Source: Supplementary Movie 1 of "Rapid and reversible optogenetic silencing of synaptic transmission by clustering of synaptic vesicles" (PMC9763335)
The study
The authors built optoSynC, in which CRY2olig(535), a plant protein that self-associates in blue light, is fused to the synaptic vesicle protein synaptogyrin (SNG-1). They test what lighting it does to synaptic transmission and behaviour in C. elegans, zebrafish and mouse neurons.

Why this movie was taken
It belongs to the first swimming tests of the tool. Young adult C. elegans expressing optoSynC in all neurons (in these assays, in an sng-1(ok234) mutant background) swim in M9 buffer over an agar plate. They are filmed as dark silhouettes on a pale background with infrared transmitted light; there is no fluorescent marker. A blue rectangle indicates the light pulse; the swimming assay used 470 nm, 0.1 mW/mm², 5 s pulses with 25 s between pulses. One panel, many animals. The printed clock is min:sec:centisec and runs from 00:46:00 to 01:29:54; playback is 2x. No scale bar is visible in the first and last frames.

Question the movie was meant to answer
Does the worms' swimming change when blue light is given, and if so how and when?

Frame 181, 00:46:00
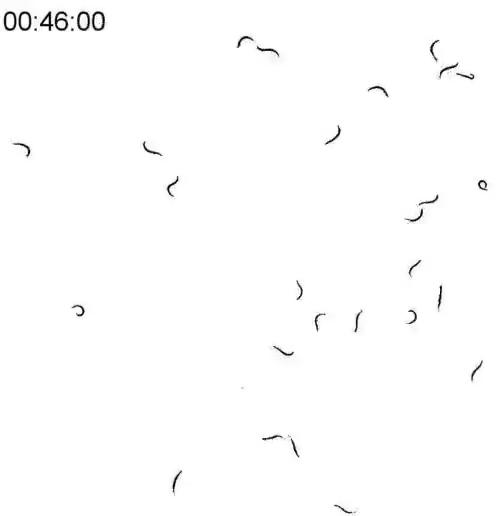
Each young adult worm swims by rhythmically bending its body dorsally and ventrally. From other work, cholinergic motor neurons contract the body wall muscle on one side while GABAergic motor neurons relax the opposite side, and in liquid this normally gives C-shaped bends at roughly one to two cycles per second. Every cycle depends on synaptic vesicles reaching release sites and fusing, so swimming is a whole-animal readout of transmission, although it cannot say which synapses are limiting.

In these animals, all neurons carry CRY2olig(535) on the vesicle protein SNG-1. Blue light should make the CRY2olig domains self-associate, probably tethering vesicles to one another and keeping them from being released. The experiment asks whether swimming then fails, how quickly, and whether it returns in the dark.

No light marker is present, so the vesicles should be free to take part in release, barring any residual effect of earlier light. The roughly two dozen worms hold varied postures: many are bent into C-shaped arcs, several are shallowly S-shaped, one is nearly straight and one is curled into a ring. This mix fits animals swimming out of phase with one another, with muscles able to produce strong bends, but a single frame cannot show beating or its rate.

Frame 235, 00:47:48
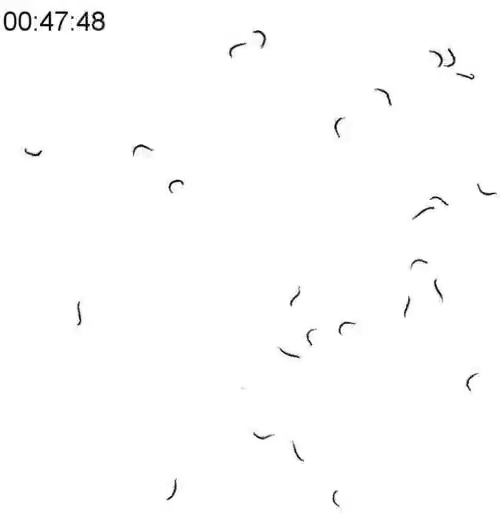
The motor circuit is sustaining vigorous swimming without blue light, so motor neurons are probably releasing transmitter cycle after cycle. Nearly all animals reverse their bends repeatedly, which confirms the earlier inference that the mixed postures reflected out-of-phase beating. The clock's last field rolls over at 60, so this interval is about 1.8 s; some worms complete roughly three dorsal-ventral cycles, or about 1.7 per second, within the usual range for swimming. The fusion protein therefore does not grossly block transmission without illumination, although subtler deficits would need control animals to detect.

The ringed worm holds its coil for about 0.3 s, then opens and resumes alternating bends. The nearly straight worm also pauses briefly before beating strongly, so neither posture was lasting paralysis. One hook-shaped animal in the upper cluster never moves. Because no light marker is shown, its immobility precedes this pulse; it may be dead, injured or quiescent, and should not be counted as a light response.

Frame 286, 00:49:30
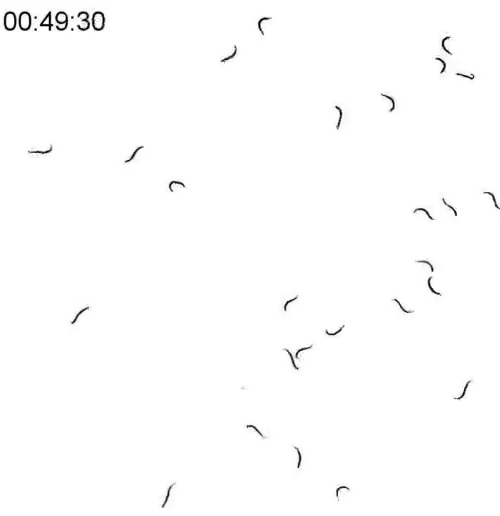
The motor circuit still drives strong swimming with no light marker shown, so its neurons are probably still recycling and releasing vesicles normally enough to keep the rhythm going. Over about 1.7 s, most worms keep switching between opposite bends, with no general loss of amplitude or slowing.

The clearest departures are brief coils. Three separate animals, one at far left, one at left-centre and one right of centre, curl tightly for roughly 0.3 to 0.8 s, then open again. The far-left and right-of-centre worms come out with their body axes turned, so these are probably reorientation turns resembling the omega turns of crawling worms. A brief excess of excitation on one side could also produce a coil, perhaps from the transgene or *sng-1* background. Because coils occur in the dark, isolated coiling or pausing later cannot by itself be credited to optoSynC. The hook-shaped worm remains motionless throughout.

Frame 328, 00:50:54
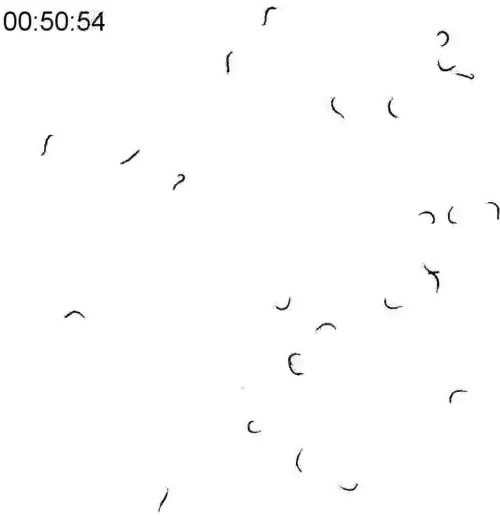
The motor circuit keeps its fast alternating rhythm with no light marker shown, so vesicle supply at the motor neuron synapses still appears able to keep pace. Over about 1.4 s most worms keep reversing deep bends. One animal right of centre completes about three dorsal-ventral cycles, or roughly two per second, so the population shows no sign of fatigue. The two overlapping pairs also go on bending, so contact between bodies does not stop the rhythm.

The exception is the left-centre worm, probably the same animal that coiled before. It goes from a C-bend into a tight ring, stays wound for about 0.7 s, then unwinds into a hook. Holding a coil takes sustained one-sided contraction, so this is unlikely to be loss of muscle drive. Repeated coiling in one animal could be reorientation or an individual bias in excitation, and makes it a poor individual for scoring a light response. The hook-shaped worm in the upper cluster is still immobile.

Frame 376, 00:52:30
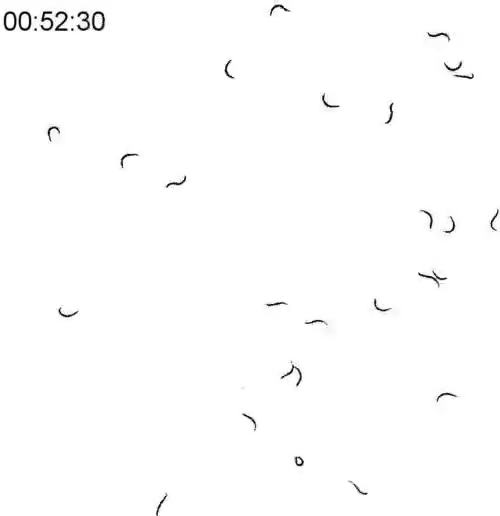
The motor circuit is still cycling at full speed with no light marker shown, so transmission at the neuromuscular synapses is still strong enough to support swimming. Over about 1.6 s, the worm left of the upper centre swings through three complete dorsal-ventral cycles, roughly 1.9 per second. Most others also keep reversing deep bends, including the overlapping pairs.

Coiling has passed to another animal. The worm near bottom centre deepens a C-bend over about half a second, closes into a ring and is still wound about 0.8 s later. Its smooth entry from an ordinary bend suggests that contraction on one side persists past the point where the rhythm should reverse, probably as a reorientation turn. Meanwhile, the habitual coiler at left-centre tightens briefly again, then opens and returns to alternating bends. These coils begin at different times in different animals, as expected of individual behaviour rather than a shared stimulus. The hook-shaped worm remains immobile.

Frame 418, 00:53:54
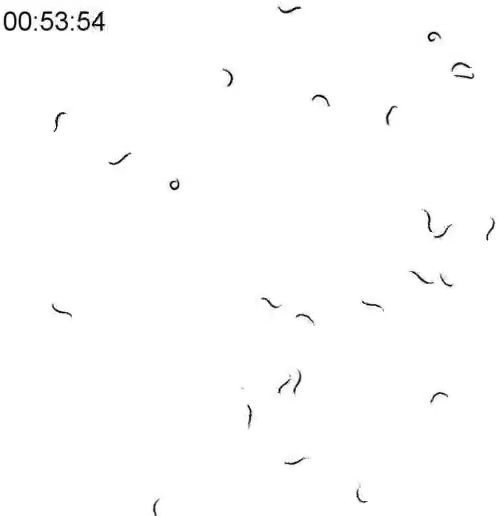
The motor circuit keeps its fast rhythm with no light marker shown, so vesicle release is still keeping pace with swimming. Over about 1.4 s, the worm just below the centre alternates between opposite bends for roughly three cycles, or about two per second, and most others also beat deeply.

Coiling again proves reversible. The bottom-centre worm unwinds within about 0.5 s and returns to alternating bends, while a neighbour up and to its left holds a tight C for roughly half a second, then opens. The habitual coiler bends into a U, loosens and closes into a ring again. The worm nearest the upper-right corner curls, passes through the opposite bend, then curls again. In these last two, coils seem to be exaggerated half-cycles within a continuing rhythm, probably a bias in dorsal-ventral excitation, and not every coil need be a reorientation turn as I suggested earlier. The hook-shaped worm remains still.

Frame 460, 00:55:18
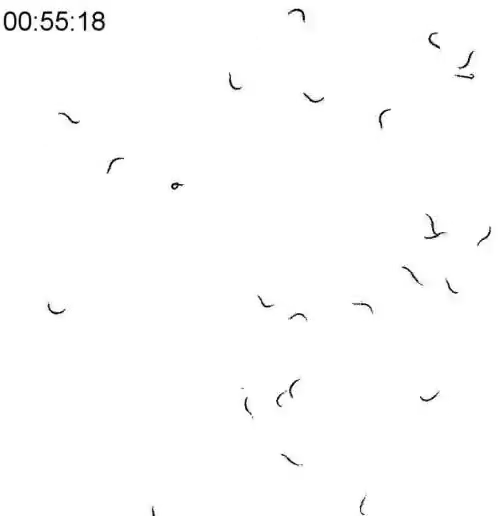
The motor circuit keeps its fast alternating rhythm with no light marker shown, so vesicle supply still appears to match demand. Over about 1.4 s, the worm at right-centre and the bottom-right worm swing back and forth for about three cycles, or roughly two per second, and most others also beat deeply.

The habitual coiler now breaks from that pattern. It stays wound for the whole interval, its ring tightening before one end begins to protrude, while its neighbours complete nearly three cycles. My suggestion that its coils are exaggerated half-cycles within a continuing rhythm therefore no longer fits well. Contraction on one side probably persists while the alternation is suspended, or the body is mechanically caught in its own loop. The upper-right coiler still fits the earlier idea: it holds its ring for about half a second, opens through an S-bend, then returns to a C. The hook-shaped worm remains motionless.

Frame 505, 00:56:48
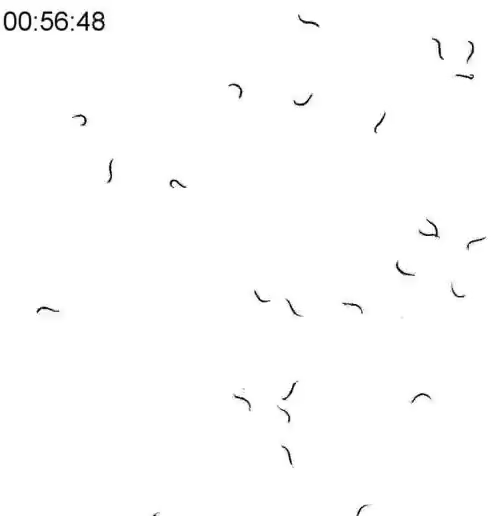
The motor circuit keeps its fast rhythm with no light marker shown, so transmission still appears to keep pace with swimming. Over about 1.5 s, the worm right of the bottom-centre group's upper pair completes about three dorsal-ventral cycles, or two per second, and most others still reverse deep bends.

The habitual coiler opens into a C within about 0.5 s, then winds back into a ring for roughly 0.4 s before loosening again. It can therefore release and rebuild the coil, making mechanical trapping less likely than recurrent one-sided contraction, perhaps from biased motor drive. The upper-right coiler has returned to ordinary alternation, while the upper-left worm curls tightly, swings through the opposite bend and curls again, as expected of an exaggerated half-cycle.

The topmost worm beats deeply to both sides throughout, with no pause. The hook-shaped worm remains still.

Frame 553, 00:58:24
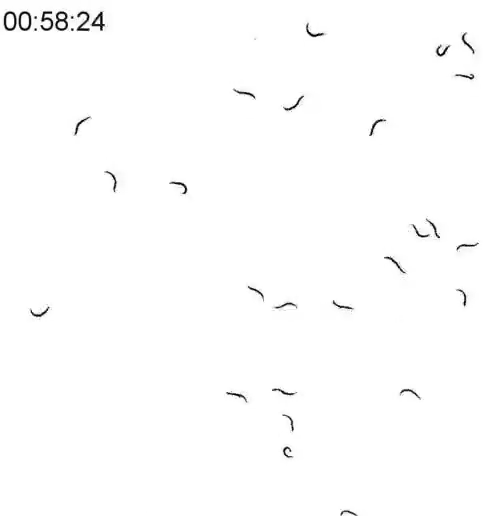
The motor circuit keeps its fast alternating rhythm with no light marker shown, so vesicle release still appears to meet demand. Over about 1.6 s, the worm to the right of the bottom-centre group completes three dorsal-ventral cycles, or 1.9 per second. The left member of the overlapping right-hand pair matches that pace as the two separate.

The topmost worm also keeps swinging through deep, opposite bends, so its motor drive reaches both sides in turn without a lapse.

Three worms close into rings: the habitual coiler for under half a second, the upper-left worm for about as long, and the upper-right coiler slightly later, still tightly curved at the end. The lowest bottom-centre worm also winds into a tight C. The same few animals tend to recur, which favours an individual bias in motor drive, though repeated reorientation turns remain possible. The hook-shaped worm remains still.

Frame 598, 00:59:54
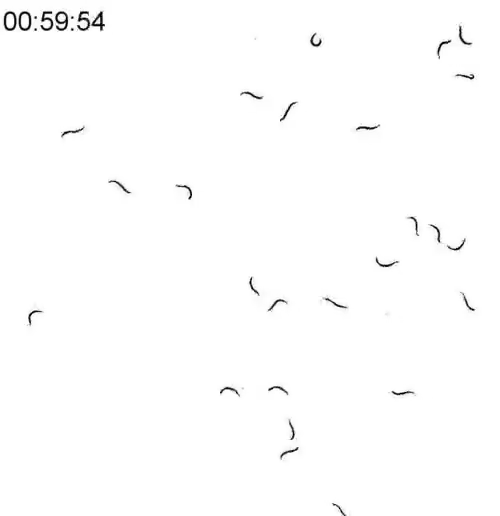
The motor circuit keeps driving strong alternating bends with no light marker shown, so transmission still appears sufficient for swimming. Over about 1.5 s, the worm to the right of the bottom-centre group makes two cycles in about 1.2 s, or 1.7 per second. Across the tracked worms the mean is about 1.5, the same as in the preceding stretches, so there is no shared slowing before the light.

The lowest bottom-centre worm stays tightly wound for about a second, closes into a ring, then opens to a shallow S, again showing that prolonged one-sided contraction is reversible. The upper-right coiler opens through the opposite bend, rings again for roughly 0.3 s and opens. The topmost worm beats deeply and ends in a ring, so coiling is not confined to the same few animals.

One worm below and right of centre stays nearly straight for the last second, probably a pause in rhythmic drive. This too precedes any marked pulse. The hook-shaped worm remains still.

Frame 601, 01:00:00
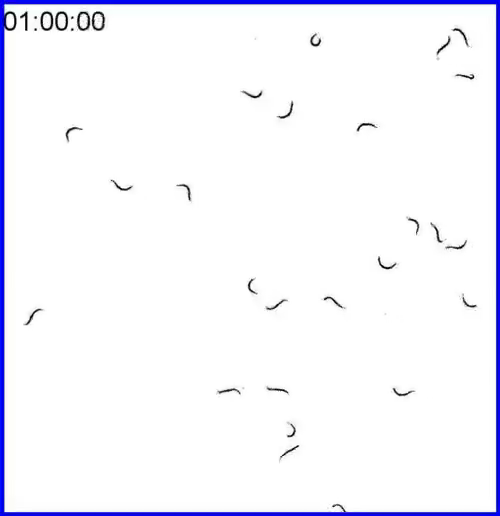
The blue-light pulse begins within this 0.1 s, as the frame marker shows, but the motor circuit is still completing strokes already under way. The upper-left worm goes from a shallow S to a C, the far-left worm opens from a hook into an S, and two bottom-centre worms flatten between bends. A fifth of a cycle is about enough for such changes, so they are ordinary swimming rather than a response.

Underneath, CRY2olig domains on SNG-1 should now be absorbing light. Self-association of CRY2 variants in other cells takes seconds or longer, so few vesicles are probably linked yet. Any effect should build up as clusters form and release falls behind.

The paused worm below and right of centre starts to bend and the topmost worm tightens its ring, both continuing individual behaviour. The hook-shaped worm stays still. Native LITE-1 photoreceptors also sense blue light, so an early change alone would not prove vesicle clustering.

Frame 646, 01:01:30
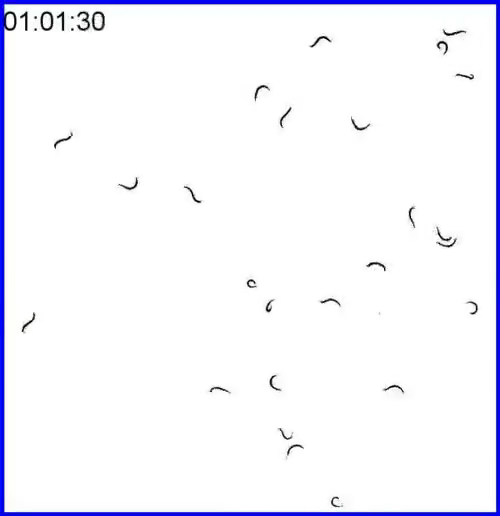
The motor circuit is still swimming after about 1.5 s of blue light, so release at its synapses has not yet fallen below what the rhythm needs. The left member of the left-hand pair completes about three dorsal-ventral cycles, or 2 per second, its rate unchanged by the light, and the tracked worms average about 1.5 cycles per second, the same as in the dark. CRY2olig is probably still nucleating clusters, or vesicles already docked when the light came on are sustaining release while the reserve becomes trapped; swimming alone cannot separate these.

The lower-right worm also keeps reversing bends of undiminished depth. Coils continue: the topmost worm opens, rings again and unwinds, while a worm just left of centre tightens over the last half second. Up to three animals are tightly wound at once, one more than at any moment in the preceding 14 s, too small a difference to call a light response. No abrupt shared reaction suggests a strong LITE-1 avoidance response either. The hook-shaped worm remains still.

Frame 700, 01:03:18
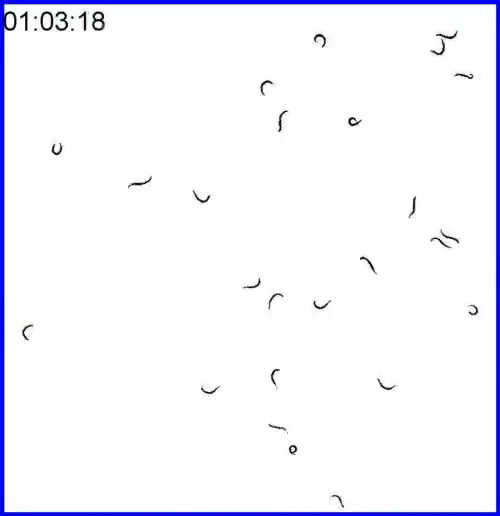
The motor circuit is slowing after about 3.3 s of blue light, which would fit CRY2olig clusters beginning to hold back vesicles that sustained release needs. The tracked worms average about 1.2 dorsal-ventral cycles per second, against 1.5 in the first 1.5 s of light, and even the fastest falls to about 1.7. A typical switch from one bend to the other lengthens from 0.3 s to 0.4 s. The lower-right worm stretches its cycle from about 0.65 s to 0.8 s, and the worm right of centre lies nearly straight for about 0.3 s before bending again.

The strokes do not weaken; bends become deeper, as if contraction on one side lasts longer before the rhythm reverses. Two or three animals are now tightly wound at a time, against about one before. One bottom-centre worm stays ringed for more than a second and the worm above and right of centre closes into a hook, while the two coiled worms near the centre reopen.

The slowing is shared across animals, unlike the individual pauses in the dark. LITE-1 signalling could contribute, but in other work bright blue light makes crawling worms speed up through LITE-1 [PMC12135013], the opposite of this. The long-still hook-shaped worm only begins to bow slightly.

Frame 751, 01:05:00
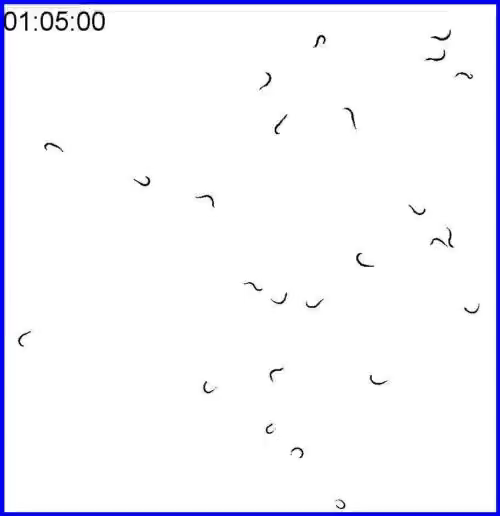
The motor circuit is still alternating after about 5 s of blue light, near the pulse's expected end, but at about half its dark pace. CRY2olig clusters are probably limiting vesicle release without stopping it. Over 1.7 s the tracked worms average about 0.85 cycles per second, against roughly 1.5 before the light, with none above 1.2. The lower-right and central worms, among the steadiest, each make about two cycles.

Bends are deep, and several worms linger in one: the topmost stays ringed for about 1.4 s before opening, and the left member of the left pair enters a C that it has not released after about 0.8 s. About three animals are tightly wound at any moment, against about one in the dark. Muscles can therefore still contract strongly while reversal is delayed, perhaps because excitation and cross-inhibition weaken unequally.

LITE-1 alone is a poor explanation, since in other work it speeds crawling in blue light [PMC12135013]. The ringed bottom-centre worm reopens and bends again. The hook-shaped worm, fixed until the light, slowly arches its straight part; it is therefore probably alive and its posture is changing with the light.

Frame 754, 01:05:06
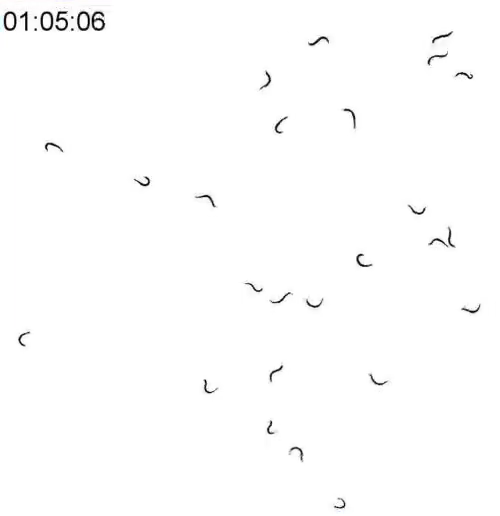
The blue light goes off within this 0.1 s, after a pulse of about 5 s, but synapses should not recover at once. In other work, CRY2-based clusters in cultured cells take minutes to come apart in the dark [PMC6406598], so vesicles already linked probably remain held back. If vesicle clustering caused the slowing, it should persist or even deepen in the dark; a LITE-1 response would probably fade sooner, though that timing alone would not settle the cause.

The motor circuit is still delivering strokes. The topmost worm and the two movers in the upper-right cluster unbend from hooks into shallow S-shapes, while the two lower bottom-centre worms and the lowest worm open their tight curves. The worm right of centre instead deepens its C. Several others barely change, but a tenth of a second is too short to distinguish held bends from slow strokes. The hook-shaped worm does not visibly move in this time.

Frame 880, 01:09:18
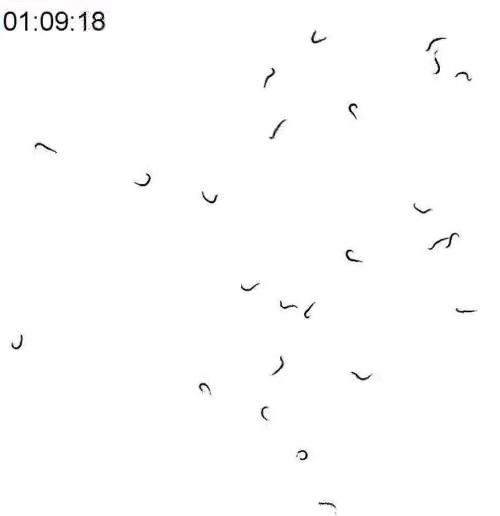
The swimming rhythm keeps slowing for about 4.2 s after the light goes off, as expected if CRY2olig clusters persist, or still grow, and keep vesicles from release sites. The tracked worms fall from about 0.75 to 0.5 cycles per second, about a third of the dark pace, and a typical half-cycle lasts 0.6 s, twice its length before the light. The central and lower-right worms still swing fully to both sides, so the rhythm is stretched and not abolished.

Prolonged coiling, which rose during the light, continues. About 1.4 to 2.1 s into the dark, four and then five worms are ringed or looped: the topmost worm, one in the upper-right cluster, the right-hand member of the right pair and two neighbours just left of centre. Never more than two were tightly wound at once before the light. The upper-right animal stays ringed for over 2 s. Perhaps excitation and cross-inhibition fail unequally, leaving one side contracted.

All five reopen by the end, though a bottom-centre worm closes. Continued slowing in the dark argues against an acute LITE-1 reaction, which in other work speeds crawling [PMC12135013]. The hook-shaped worm stays in place but arches further as its hooked end opens, so it is not inert.

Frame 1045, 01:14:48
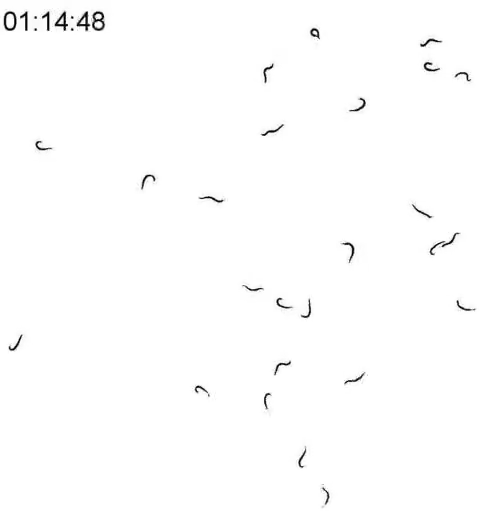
The slowing outlasts the light and deepens, as expected if CRY2olig clusters stay assembled in the dark and keep vesicles from resupplying release sites. From about 4 to 10 s after the pulse the tracked worms average about 0.4 cycles per second, roughly a quarter of the dark pace, and a typical half-cycle takes 0.8 s. One bottom-centre worm stays ringed for roughly 4 s before opening, and the left-most of the three worms near the centre is wound for about 3.5 s, both longer than any coil seen before the light. The right-hand member of the right pair drifts slowly within an S, while its neighbour above stays shallow or straight, suggesting weakened rhythmic drive.

Many worms are nevertheless still rhythmic. The upper worm left of the midline bends one way, then the other, about once every 3 s, and the far-left worm reverses more than once. Each half of the cycle still reaches a deep bend, so muscle and motor output work; the alternation has become slow.

This persistence weakens a brief LITE-1 response without excluding it. Both coilers reopen, so transmission is impaired, not abolished. The hook-shaped worm now holds an arched posture with its tip opened, unlike its pose before the light.

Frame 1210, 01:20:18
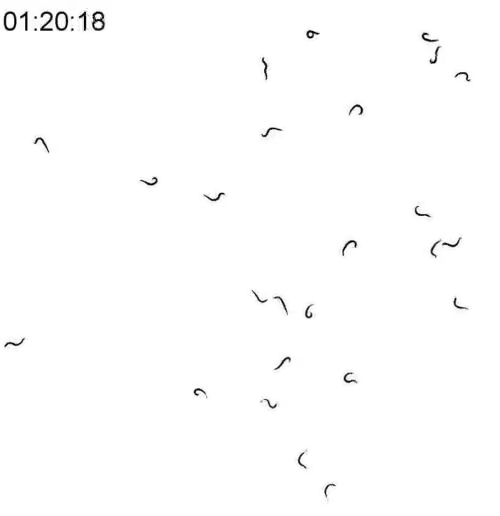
Slow, irregular swimming persists 10 to 15 s after the pulse, so vesicle release is probably still limited by CRY2olig clusters that have not come apart. The tracked worms average about 0.3 cycles per second, a fifth of the dark pace, with about 1.1 s for a typical half-cycle. The rhythm therefore shows no recovery. The middle worm of the three near the centre holds a C for nearly 5 s before opening. The worm right of centre winds slowly tighter over about 2.5 s, and a lower bottom-centre worm coils for about 2.3 s; both then unwind. The worm above the right-hand pair lies shallow for most of the interval, then bends deeply, so its muscles can still contract and its drive probably comes intermittently.

The right member of that pair moves from its S into a U, so its near-stillness was not lasting paralysis. The worm at far right keeps alternating with a cycle of about 2.6 s. Impairment is therefore partial and varies between animals. LITE-1-driven arousal would be expected to quicken movement, as it does in crawling worms [PMC12135013], and so explains this poorly. The hook-shaped worm keeps its arched posture.

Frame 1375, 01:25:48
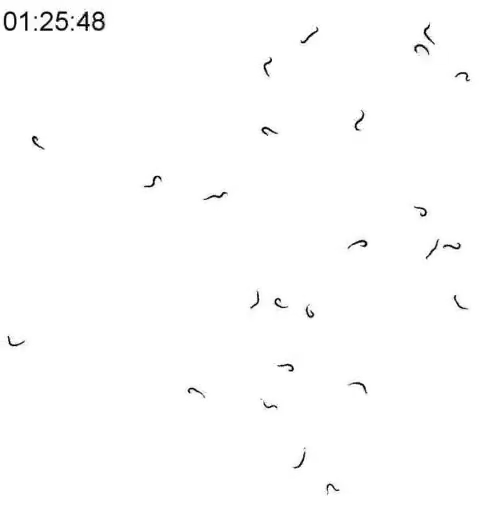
Vesicle release probably remains restricted about 15 to 21 s after the pulse, because swimming is still slow and shows no shared return to rhythm. The tracked worms average about 0.3 cycles per second, unchanged from the preceding 5 s. The middle worm of the three near the centre again keeps a C- or hook-like bend, this time for over 4 s and still so at the end. The worm above the right-hand pair goes from ring to C, passes through an S and then bends the opposite way, one slow reversal in about 5 s. Its muscles can therefore contract to either side, which points to slowed alternation of motor drive. The right member of that pair mostly stays shallow, so its drive looks weak.

Function persists elsewhere: the worm right of centre alternates deeply with a cycle of about 3 s, and the central worm keeps changing bend direction. The steady low rate fits CRY2olig clusters that are dissolving slowly, if at all, over these seconds; LITE-1 arousal would be expected to raise it instead. The hook-shaped worm keeps its arched posture.

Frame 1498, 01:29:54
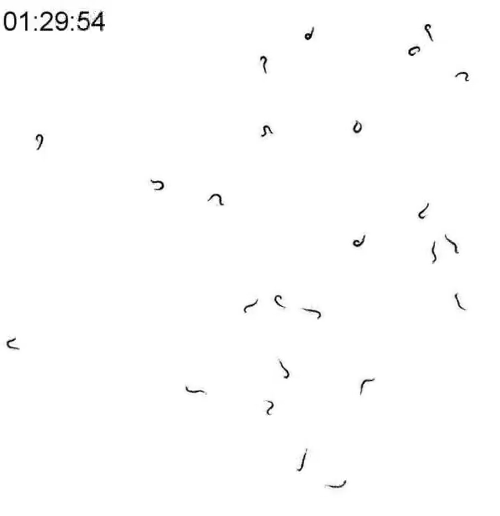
Swimming has not recovered about 25 s after the light went off, which fits CRY2olig clusters still holding back vesicles throughout the dark period. The tracked worms average just under 0.3 cycles per second, about a fifth of the pace before the light, with a typical half-cycle of 1.2 s. The worm right of upper centre deepens from a J into a U and then a ring over about 2 s, and the topmost worm stays looped for nearly 3 s. The worm above the right-hand pair holds one hook for about 2 s, reverses, then holds the opposite one for roughly 1.4 s. Motor drive still reaches both sides but alternates too slowly.

Some transmission survives: the middle worm of the three near the centre releases its long-held C before bending the same way again, and the worm below and right of centre still reverses.

Overall, swimming falters within 2 to 3 s of light onset and stays slow to the end. Fatigue is unlikely because the rate was steady until the light, and LITE-1 arousal should quicken movement, but there is no unlit or non-optoSynC control here. The hook-shaped worm stays arched and slightly more folded.

